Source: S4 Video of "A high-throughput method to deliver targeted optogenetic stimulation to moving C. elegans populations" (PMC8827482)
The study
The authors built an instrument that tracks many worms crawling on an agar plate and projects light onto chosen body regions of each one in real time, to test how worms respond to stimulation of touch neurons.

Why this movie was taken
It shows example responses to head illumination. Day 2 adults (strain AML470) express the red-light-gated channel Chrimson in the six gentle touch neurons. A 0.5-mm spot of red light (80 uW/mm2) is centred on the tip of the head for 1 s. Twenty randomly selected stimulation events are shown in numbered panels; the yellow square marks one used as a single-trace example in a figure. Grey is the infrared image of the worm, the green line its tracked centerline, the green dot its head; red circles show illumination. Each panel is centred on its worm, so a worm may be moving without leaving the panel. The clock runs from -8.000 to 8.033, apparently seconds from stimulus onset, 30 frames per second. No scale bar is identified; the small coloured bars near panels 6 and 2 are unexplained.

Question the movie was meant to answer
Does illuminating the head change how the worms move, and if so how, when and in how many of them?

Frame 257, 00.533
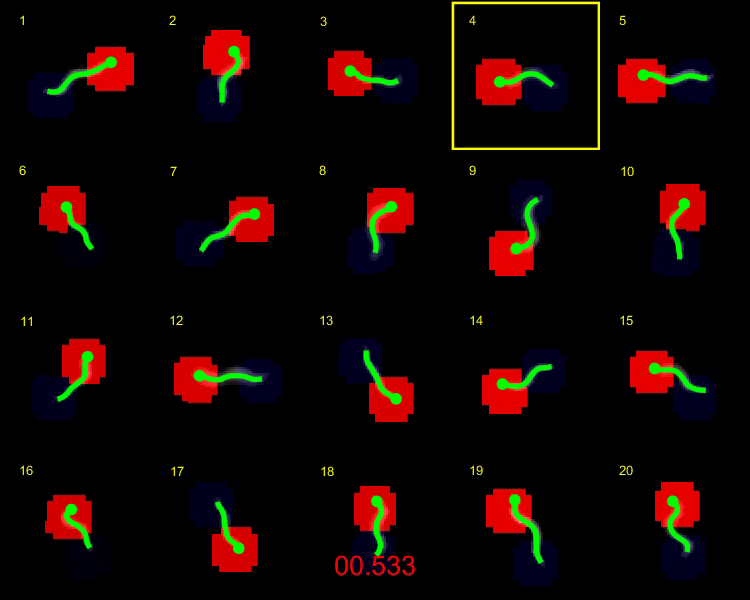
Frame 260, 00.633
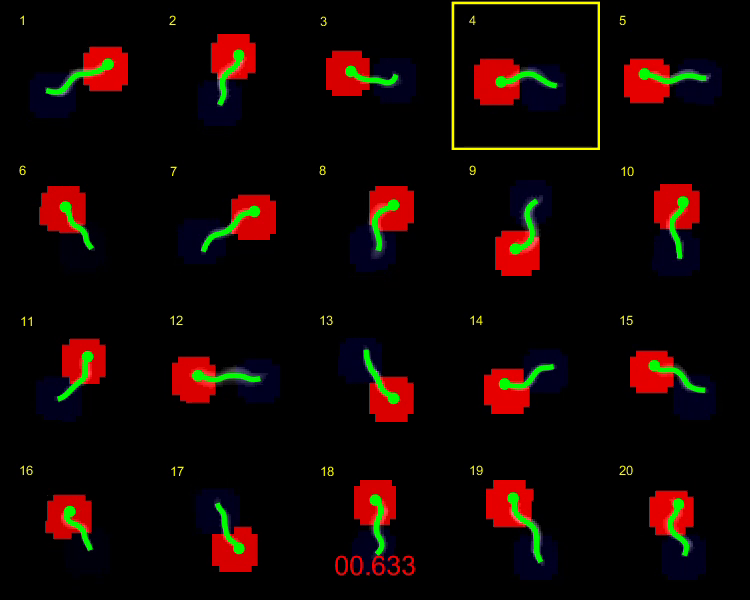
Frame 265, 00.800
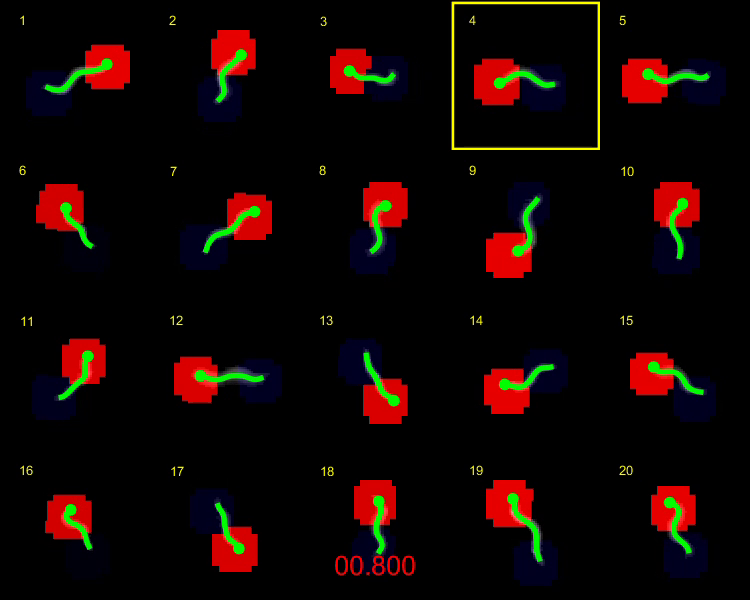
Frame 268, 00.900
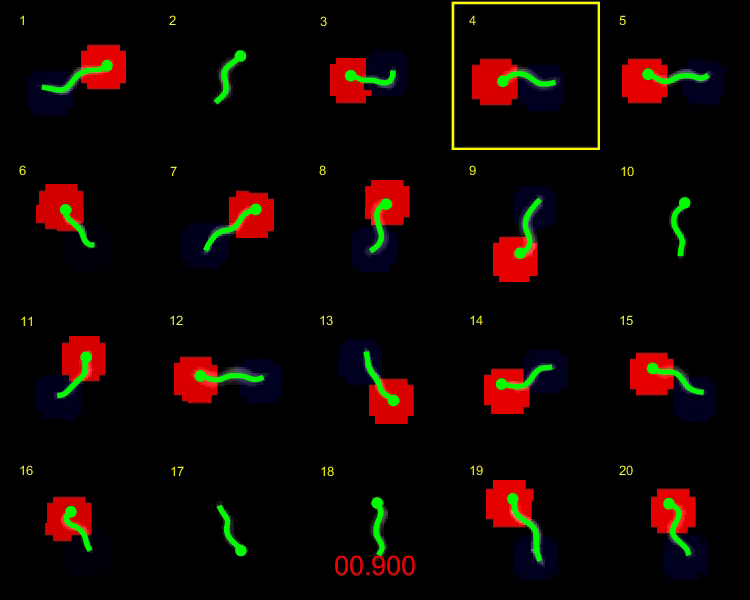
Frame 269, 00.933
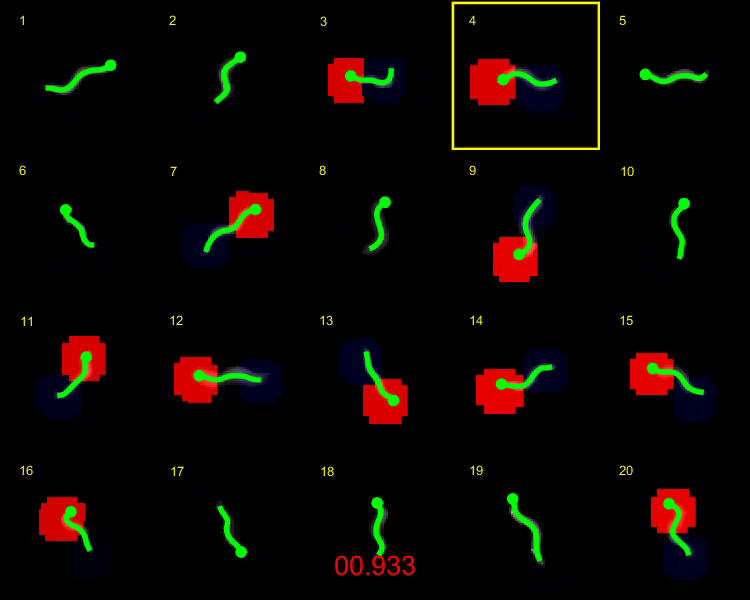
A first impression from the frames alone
A single long reversal swings the body axis by roughly a right angle, with no omega turn. Seen: worm 1 enters the light with its head up and to one side of its tail. It keeps sending bends headward, and the whole axis rotates gradually until the head points almost the opposite way vertically by 8.033 s. It never closes into an omega. Deep, one-sided-looking tail bends accompany the rotation. Worm 4's axis also rotates, by several tens of degrees, during its headward waves and before its omega turn. Established: reorientation after touch is usually credited to the turn that ends the reversal. Inference: in long reversals the leading tail may steer backward crawling through unequal dorsal and ventral bends, so reorientation can begin before any head turn. The notes record the reversal but not the rotation.

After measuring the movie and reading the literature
Worm curves while backing up: already known
One light-startled worm backed up along a curved path and turned its body by about 90 degrees with no sharp turn in view, a kind of turning during escape reversals that was measured in 2016.

First, what went against the idea or could not be tested. Posterior bend bias, the proposed steering signal, does not by itself significantly predict rotation (r = -0.47, p = 0.14, n = 11). Ventral side, plate-frame tracks and unlit long reversals were not available. So the observation stands, but its mechanism is only partly supported.

A touched C. elegans normally backs away and, after a long reversal, often makes a sharp omega turn. Worm 1 changes direction during the backing itself. Its axis stays nearly still for about two seconds of reversal, then rotates steadily to 91 degrees by 8 s. The raw grey image gives the same angle. The clip ends while it is still reversing, so a later omega turn cannot be excluded. Worm 4 rotates 57 degrees before it coils.

In four movies, 4 of 11 long reversals turn by more than 50 degrees; the others turn by 27 or less, three of them by 5 or less. One of the four had begun before the light. Of six starting within a second after light onset, three exceed 50 degrees.

What is seen is curved crawling in reverse. Whole-body mean curvature correlates with rotation (r = -0.87), and combined with speed gives the right sign in 11 of 11 and agrees within 20 degrees in 10 of 11. A worm following its own track must roughly obey this, and three reversals are under-predicted by 15 degrees or more, the worst being 56 against 96. In worm 1 alone, I can show deeper bends to one side entering at the tail and passing headward.

Forward worms do it too: 8 of 66 forward runs turn by more than 50 degrees. Rotation per body length is 22 degrees in reverse and 14 forward, p = 0.22, or 0.06 to 0.21 across detection settings. A modest excess in reversals is neither shown nor excluded. Nor is the light shown to cause the bias: three of five worms curved to the same side beforehand.

The source paper plots these events as velocity (Fig 2g). Figs 3 and 4 and S3-S6 Figs show velocity states or reversal probability, and none shows orientation. But Broekmans and colleagues (PMC5030097) measured reorientation in infrared-evoked escape reversals, found it strongly correlated with mean body bending, and proposed tyramine. Worm 4's reversal bias and later coil are on the same side, consistent with that, but this is one animal.

The rotation is real and its kind already known. What remains is a different trigger and a turn-sized rotation with no omega turn in view.

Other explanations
1. Tracking or display artefact (head-tail flip, rotated crop): about 1%. No axis jumps in worm 1; grey-image axis agrees.
2. Side-slip or passive pivoting as the main cause: about 3%. Predicted and seen agree for worm 1 (-94, -90) and worm 4 (-55, -57). Against my reading: S5 panel 8 is under-predicted (56, seen 96), as are S5 panel 3 (33, seen 52) and S3 panel 16 (9, seen 27), so slip or measurement error may contribute.
3. Each worm's own chance curvature bias, unrelated to the stimulus, as the ORIGIN of the bias (compatible with the kinematic account): about 50%. For: S5 panel 8 already curved to the same side before light (mean curvature -0.43 forward, -0.28 reversing). Against: worm 4 changed side (-0.17 to +0.52). Overall 3 of 5 testable worms kept the side (one with a reversal bias of only 0.03) and 2 changed, which does not decide it. Worm 1 gives no baseline because it was nearly stationary before light.
4. A slow open turn replacing the omega turn: about 2%. Waves run headward throughout and Fig 2g row 1 stays at reversal velocity to 8 s.

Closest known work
PMC5030097 (Broekmans et al. 2016, eLife; opened): nearest, and essentially the same finding. In the infrared-evoked escape response the REVERSAL segment itself reorients the worm (mean 0.13 pi rad, about 23 deg; variance 0.23 pi rad2, which I convert to SD about 49 deg), strongly correlated with the mean of the whole-body bending mode a3; tyramine is proposed. 91 deg is about 1.4 SD from that mean if the sign matches and about 2.3 SD if it is opposite; the sign cannot be scored here. Left as new: only the trigger (touch-neuron Chrimson) and a reversal with no omega turn in the 8 s viewed, whereas their analysis excluded recordings with no identifiable turn.
PMC3614513 (Donnelly et al. 2013; passages): tyramine promotes the ventral omega turn in touch escape; ablating GABA motor neurons gives curved forward tracks; reorientation credited to the turn.
PMC13246447 (Nat Neurosci 2026; passages): neural activity during reversals predicts the direction of the next turn; different question.
PMC4653917 (search result only, not opened): reversal and gradual curve as separate manoeuvres.

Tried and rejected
First extraction script returned nothing; rewritten. S2 panel 18 skipped for missing centerlines. Not supported: reversals rotate more per distance than forward runs (p = 0.22; 0.06-0.21 over four settings); posterior mean curvature alone predicts rotation (p = 0.14); all long reversals rotate (S5 panel 13, 1.86 BL, -4 deg; main worm 8, 1.16 BL, -2 deg, a later reversal at 5 s); the bias is new with the light (3 of 5 worms kept their forward side). Rejected: tracking artefact. Worm 4's coiled frames after about 6 s were excluded because the centerline jumps. Speed was rebuilt from body shape by minimising sideways slip, so predicted rotation is not fully independent of measured rotation. Events are few, and repeat runs of one worm were treated as separate.

